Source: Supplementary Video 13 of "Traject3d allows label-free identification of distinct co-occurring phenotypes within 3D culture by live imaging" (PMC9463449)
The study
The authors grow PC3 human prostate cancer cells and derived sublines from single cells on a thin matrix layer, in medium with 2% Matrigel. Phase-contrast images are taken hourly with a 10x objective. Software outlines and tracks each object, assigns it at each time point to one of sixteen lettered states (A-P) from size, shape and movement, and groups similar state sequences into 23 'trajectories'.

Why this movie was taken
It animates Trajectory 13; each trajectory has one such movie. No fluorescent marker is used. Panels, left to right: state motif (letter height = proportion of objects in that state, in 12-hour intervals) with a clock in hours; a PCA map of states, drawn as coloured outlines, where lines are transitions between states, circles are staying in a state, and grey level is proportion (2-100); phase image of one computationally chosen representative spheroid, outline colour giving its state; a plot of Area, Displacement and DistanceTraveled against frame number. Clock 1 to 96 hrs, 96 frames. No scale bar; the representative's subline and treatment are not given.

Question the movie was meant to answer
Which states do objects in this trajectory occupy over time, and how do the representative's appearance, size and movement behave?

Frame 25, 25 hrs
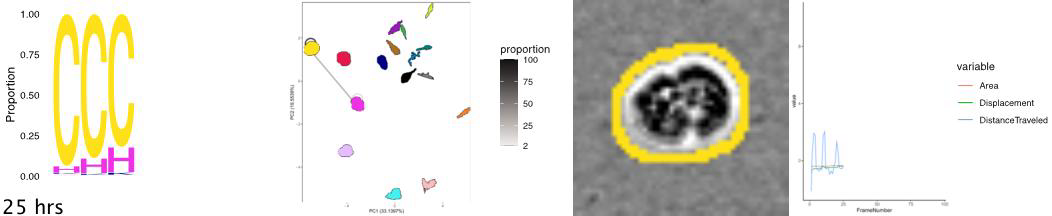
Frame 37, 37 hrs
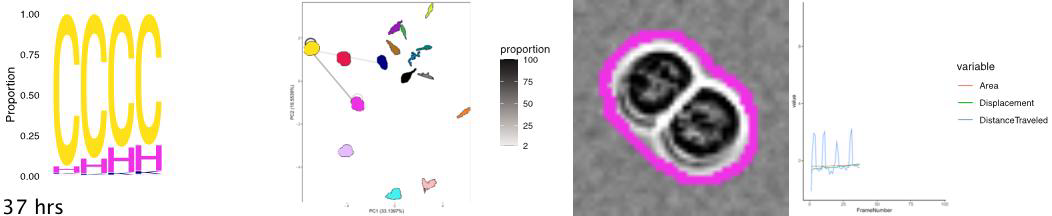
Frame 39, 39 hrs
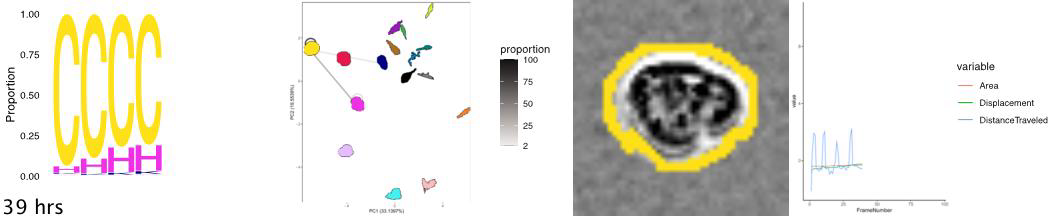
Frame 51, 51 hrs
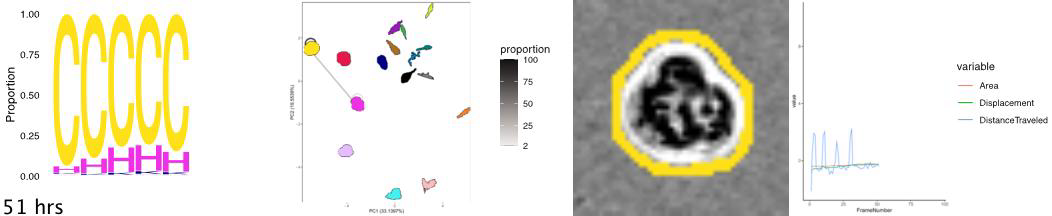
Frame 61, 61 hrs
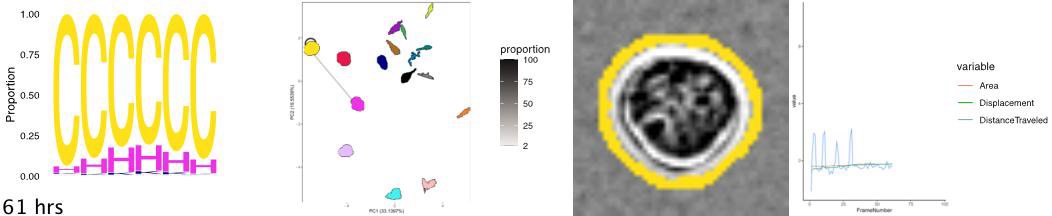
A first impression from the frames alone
Both sister cells appear to round and detach together, with internal ringed spots lost, about 16 h after the first candidate division. Frames: at 36 h the two-lobed body holds about three dark spots ringed by paler zones. At 37 h two similar, near-perfect spheres meet at a straight bright interface, the ringed spots are less evident, and one sphere has an irregular dark central patch. By 38-39 h there are smaller lobes and renewed compaction (38 h is from the notes). Established: mitotic cells round up, nucleoli disassemble, and sister cells often have correlated cycles. Inference: the ringed spots could be phase-dark nucleoli in nuclei, so their fading would support paired mitotic entry. A cycle of about 16 h would be short for PC3, which usually doubles more slowly. Synchrony rests on one hourly frame.

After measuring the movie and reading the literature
Two joined cancer cells round up together
In one hourly frame of one movie, two joined prostate cancer cells become smooth, nearly equal balls, and an hour later at least three smaller bodies appear; both cells may be dividing at about the same time, but without a nuclear marker this is not shown.

First, what could not be tested: there is no nuclear marker, images are hourly, and four cells after the event cannot be counted securely. The full sequence was found in 1 movie and in 0 of 5 others. Paired mitosis is therefore an inference from one frame.

A cell entering mitosis rounds up, loses its nucleoli and gives two half-volume daughters; sister cells often do so close in time. The shape change here is real. A compact two-lobed body at 36 h becomes, at 37 h, two smooth bodies of 64 and 67 px equivalent diameter meeting at a straight bright line. Dark area rises about 9% and the background is steady, so merging, splicing or refocus do not explain it. They stay in contact, so 'detach' overstates it.

The ringed spots weaken: best ring score 107 to 64, texture SD 47 to 39. But 35 h scores lower still, one hour before clear rings return. Ring loss is poor evidence of nucleolar breakdown.

At 38 h at least three smaller bodies are visible. Two outer ones, 45 and 49 px, are slightly under the 51-53 px expected for half a sphere; all four segmented pieces hold only about two thirds of the earlier volume, less than in two clear divisions elsewhere (0.82 and 0.93). By 45 h there are four main pieces. One division is likely and two are possible.

Other movies cut both ways. In Videos 8 and 18 a smooth cell becomes two low-texture bodies within an hour. But the first candidate divisions of this movie and of Video 12 lack that drop, and non-dividing bodies in Video 8 reach similar values. Video 8 at 10-11 h shows two spheres with ringed spots and no added body: loosening alone gives the shape. Video 18 at 32 h shows that daughters of one cell can look like the 37 h pair.

I favour mitosis of both cells (0.45), over one dividing sister (0.2), loosening without mitosis (0.2), daughters of a single late division (0.12) and artefact (0.03). The cycle is about 15-20 h, not securely 16 h, while projected volume doubles in 31-40 h, which speaks against so early a second division.

The source paper does not describe the event; its figure of this spheroid jumps from 36 to 48 h. Close timing of sister divisions is known in leukaemia cells, and PC3 mitotic rounding has been filmed. What remains is one unproved example of ordinary biology. A histone-labelled movie at 5-10 min intervals would settle it.

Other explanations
1) Only one sister divides (0.2). For: two near half-size bodies plus a larger central body at 38 h fits three cells; Video 8 at 20-24 h shows one small dark body beside one large round cell. Against: the spheres look alike at 37 h; four main pieces at 45 h. 2) Loosening of contact without mitosis (0.2). For: Video 8 at 10-11 h has two spheres and a bright interface with ringed spots (score up to 105) and no added body in the next hours; low texture is not specific; slow volume growth. Against: at least three smaller bodies at 38 h. 3) Fresh daughters of one cell, first division at 36-37 h (0.12). For: Video 18 at 32 h looks almost the same; 35 h is one round body; lobed shape without division also occurs (Video 18 at 10 h). Against: two lobes with separate ringed spots at 36 h and a third body at 38 h. 4) Focus, splice or merging artefact (0.03). Against: stable background, conserved dark area, no neighbour in view.

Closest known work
Nearest opened: PMC6303304 (passages), leukaemia cells in micro-trenches; sister cycle durations correlated r = 0.85, mean difference 2.3 h, 85 pairs. Same: near-synchronous sister division. Differs: cell type, no 3D matrix, proper statistics. PMC6873561 (passages): PC3 cells filmed every 10-15 min from rounding to abscission. Same: PC3 mitotic rounding. Differs: monolayer, no sister comparison seen. Not opened, abstracts only: PMC2364090 (PC-3 in Matrigel), PMC11169520 (label-free nucleoli). Left as new: one unlabelled example in a PC3 doublet in 3D culture, unproved.

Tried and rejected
Counting ringed spots at a fixed threshold: no separation of 37 h. Coarse watershed merged lobes at 38 h and missed lobes in joined frames such as 36 h; a finer one gave four pieces, two poorly bounded. Sphere volumes are approximate because bodies overlap and may be flattened. Texture SD as a marker of division: present in 2 of 4 candidate one-to-two divisions (Videos 8, 18; not Video 12 or this movie's first), and also seen in non-dividing bodies, so not specific. Video 1 frames, already in the sandbox, show an unchanging object. No opened source gave a usable PC3 cycle time.

